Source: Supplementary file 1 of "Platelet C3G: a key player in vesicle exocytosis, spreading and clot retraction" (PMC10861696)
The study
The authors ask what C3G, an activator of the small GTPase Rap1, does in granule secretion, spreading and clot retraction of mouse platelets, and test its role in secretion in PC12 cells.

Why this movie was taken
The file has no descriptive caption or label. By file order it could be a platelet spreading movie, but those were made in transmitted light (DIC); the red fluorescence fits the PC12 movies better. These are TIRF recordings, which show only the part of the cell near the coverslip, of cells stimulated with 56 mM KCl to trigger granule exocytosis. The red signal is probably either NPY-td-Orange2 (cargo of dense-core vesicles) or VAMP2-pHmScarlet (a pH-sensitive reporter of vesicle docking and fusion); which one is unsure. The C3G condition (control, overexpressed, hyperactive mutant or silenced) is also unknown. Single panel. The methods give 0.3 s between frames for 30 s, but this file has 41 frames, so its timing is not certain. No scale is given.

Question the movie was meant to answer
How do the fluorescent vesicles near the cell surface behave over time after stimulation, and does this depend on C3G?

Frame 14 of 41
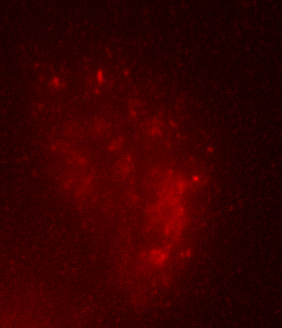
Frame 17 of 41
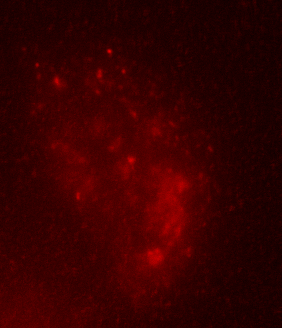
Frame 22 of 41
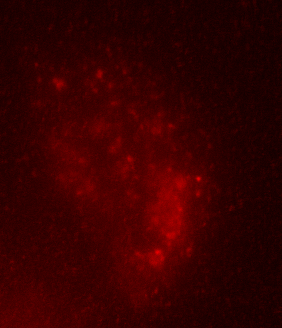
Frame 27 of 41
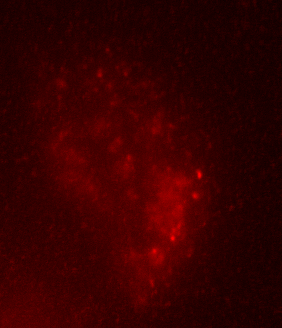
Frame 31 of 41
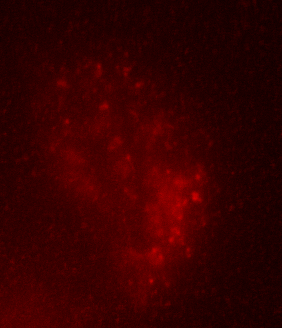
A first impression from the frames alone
Three successive occupants of one membrane site repeat a similar sequence: outward shift, brightening, elongation, and in two cases loss. Frames show: at 14-15 the held vesicle moves slightly outward along the edge, brightens and broadens, and is nearly gone by 17. The next occupant holds from 18 to about 25, shifts the same way at 26-27 as it brightens and elongates, and has lost most of its signal at 28. The third holds from about 31, shifts the same way from 36, brightens to 38-39 and is a slanted rod at 41, where the movie ends. Neighbours do not share the shift, so stage drift is unlikely. Established: a vesicle whose lumen loses acidity brightens with either candidate label, but this alone does not move it. Inference: movement and brightening may be coupled, for example if release from a cortical actin tether lets a vesicle slide to a fusion-competent place, or if a second vesicle joins it before both leave. If the coupling is general, displacement just before brightening could be a readout of priming that C3G/Rap1-dependent actin could alter. Three events at one site are too few to show a rule.

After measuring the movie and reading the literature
Bright vesicles shift at one cell edge spot
At one place on one cell's edge a bright spot shifted three times as its total signal rose, but the signal was lost in only two of the three, one 'long' vesicle was really two spots, and what causes the movement was not tested.

Not tested: cause. The files have no actin, no pH-insensitive label and no height measure. The link between movement and brightening was not disproved either.

Seen: at one site in one cell, a spot shifted in 3 of 3 episodes by 2.8, 3.0 and 5.7 px, against slow field drift below half a pixel. Summed signal rose in 3 of 3, but in the first the peak hardly rose and the spot mainly broadened. Signal was lost in 2 of 3; the third was still bright when the movie ended. All shifts point roughly upwards in the image, partly outward and partly along the edge. A dim spot persists in the gaps, so three separate occupants are not established.

The episodes differ. The second contains two spots that separate from 3.2 to 7.1 px over frames 26-30, and a two-spot fit beats one ellipse from 27 to 31. Synthetic spots show that the comparison can tell the two cases apart. It is not perfectly specific, because it also won in frames 11, 12 and 18 with a weak second spot, and in 26 the ellipse won. The first and third episodes fit better as one spot at the key frames 15, 36, 38, 39 and 41. So overlap explains 1 of 3, not all.

The site also gives counterexamples: signal rose in frames 10-11 with a small opposite shift and no loss, and in 18-22 the spot sat at the shifted place and returned without loss. Without the third episode, brightness and vertical position are unrelated.

Across the cell, steps are larger when spots brighten or dim than when steady, and follow the size, not the sign, of the change. That suits vesicles moving in three dimensions, an inference. Against this, spots that brightened and were then lost moved more than those that only brightened (2.34 against 1.47 px, p=0.022, overlapping windows, this site included). Brighten-then-loss events also moved further than all windows in 3 of 5 other movies, one of another kind, with small numbers in most. I therefore cannot dismiss a coupling.

No cloud accompanied loss, though a fast one could be missed. A pH flash is known for NPY-td-mOrange2 but would not explain movement. The source passages and Fig 6 measure brightness, counts and area, not position.

I judge ordinary vesicle motion and overlap about 60% likely. Nearest opened paper is PMC4474633; what is left as new is a like-directed shift at a single site, too little to show a rule.

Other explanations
Judged separately; they overlap. None was tested directly.
1. Tether release or a slide to a fusion place before brightening, 12%. For: A and C fit as single spots; like direction; more movement before brighten-then-loss in the main movie and some others. Against: C shows no loss by the movie's end; counterexamples at the same site (10-11, 18-22); no actin marker; no release cloud.
2. Two vesicles meeting, with or without fusing, 15%. For: B's summed signal doubles and it contains two spots. Against: they separate by 28-30; not shown in A or C.
3. True fusion with a pH flash in A or B, 20% for at least one. For: brighten then loss fits NPY-td-mOrange2. Against: no cloud (6-10 px ring -2.9 at 16, 0.4 at 28), a dim spot remains, A's peak hardly rises. A fast cloud could be missed. It would not explain the movement.
4. Local movement of the edge or a protrusion, 10%. For: like direction, mostly along the edge in C. Against: the one neighbour measured, 20 px away, drifts oppositely by about 3 px in 22-29.
5. Stage drift, splice or saturation, under 3%: slow drift small, frame differences even at 3.97-4.14, clipping limited.

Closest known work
Nearest opened: PMC4474633 (passages): NPY-td-mOrange2 granules flash then lose signal under raised K+; the rise is assigned to luminal pH rather than height. Same: brighten then loss with a candidate label, here 2 of 3 episodes. Differs: no lateral shift in the passages read.
PMC3237607 (passages): PC12 cells; exocytic sites avoid actin-rich regions. Differs: no shared shift of occupants.
PMC9988257 (passages): beta-cell granules classed by whether visible before fusion, not by displacement.
PMC3800816 (passages of a review): actin tethering, preferred fusion sites, myosin-dependent granule mobility.
PMC11795275 (passages): sequential or compound exocytosis at one site in beta cells.
Left as new: only the like-directed shift of three episodes at one site, n=1 site. Classic papers on granule motion and fusion hotspots were not returned by my searches, so they are leads only and absence is not proof.

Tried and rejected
Drift and frame-jump check (1); elliptical fits (6) and kymographs (7); one-spot, ellipse and two-spot fits (15) with synthetic controls (23); ring signal for a cloud (15); tracking in six movies (16); edge-normal split (23); held-then-lost search (29); classed windows in five movies (30). Limits: windows overlap and repeat sites, so p values are optimistic; 16 includes track switches. In 29, 13 of 20 entries moved >2 px, but only 13 of 20 brightened by >1.25, several share a site, two are this site, and at least one (16.5 px) is a jump to another spot; 5 of the 13 large shifts point within 45 deg of up. Not run: a test of common direction, a de-duplicated version of 30, and a search for repeated use of a site in other movies.

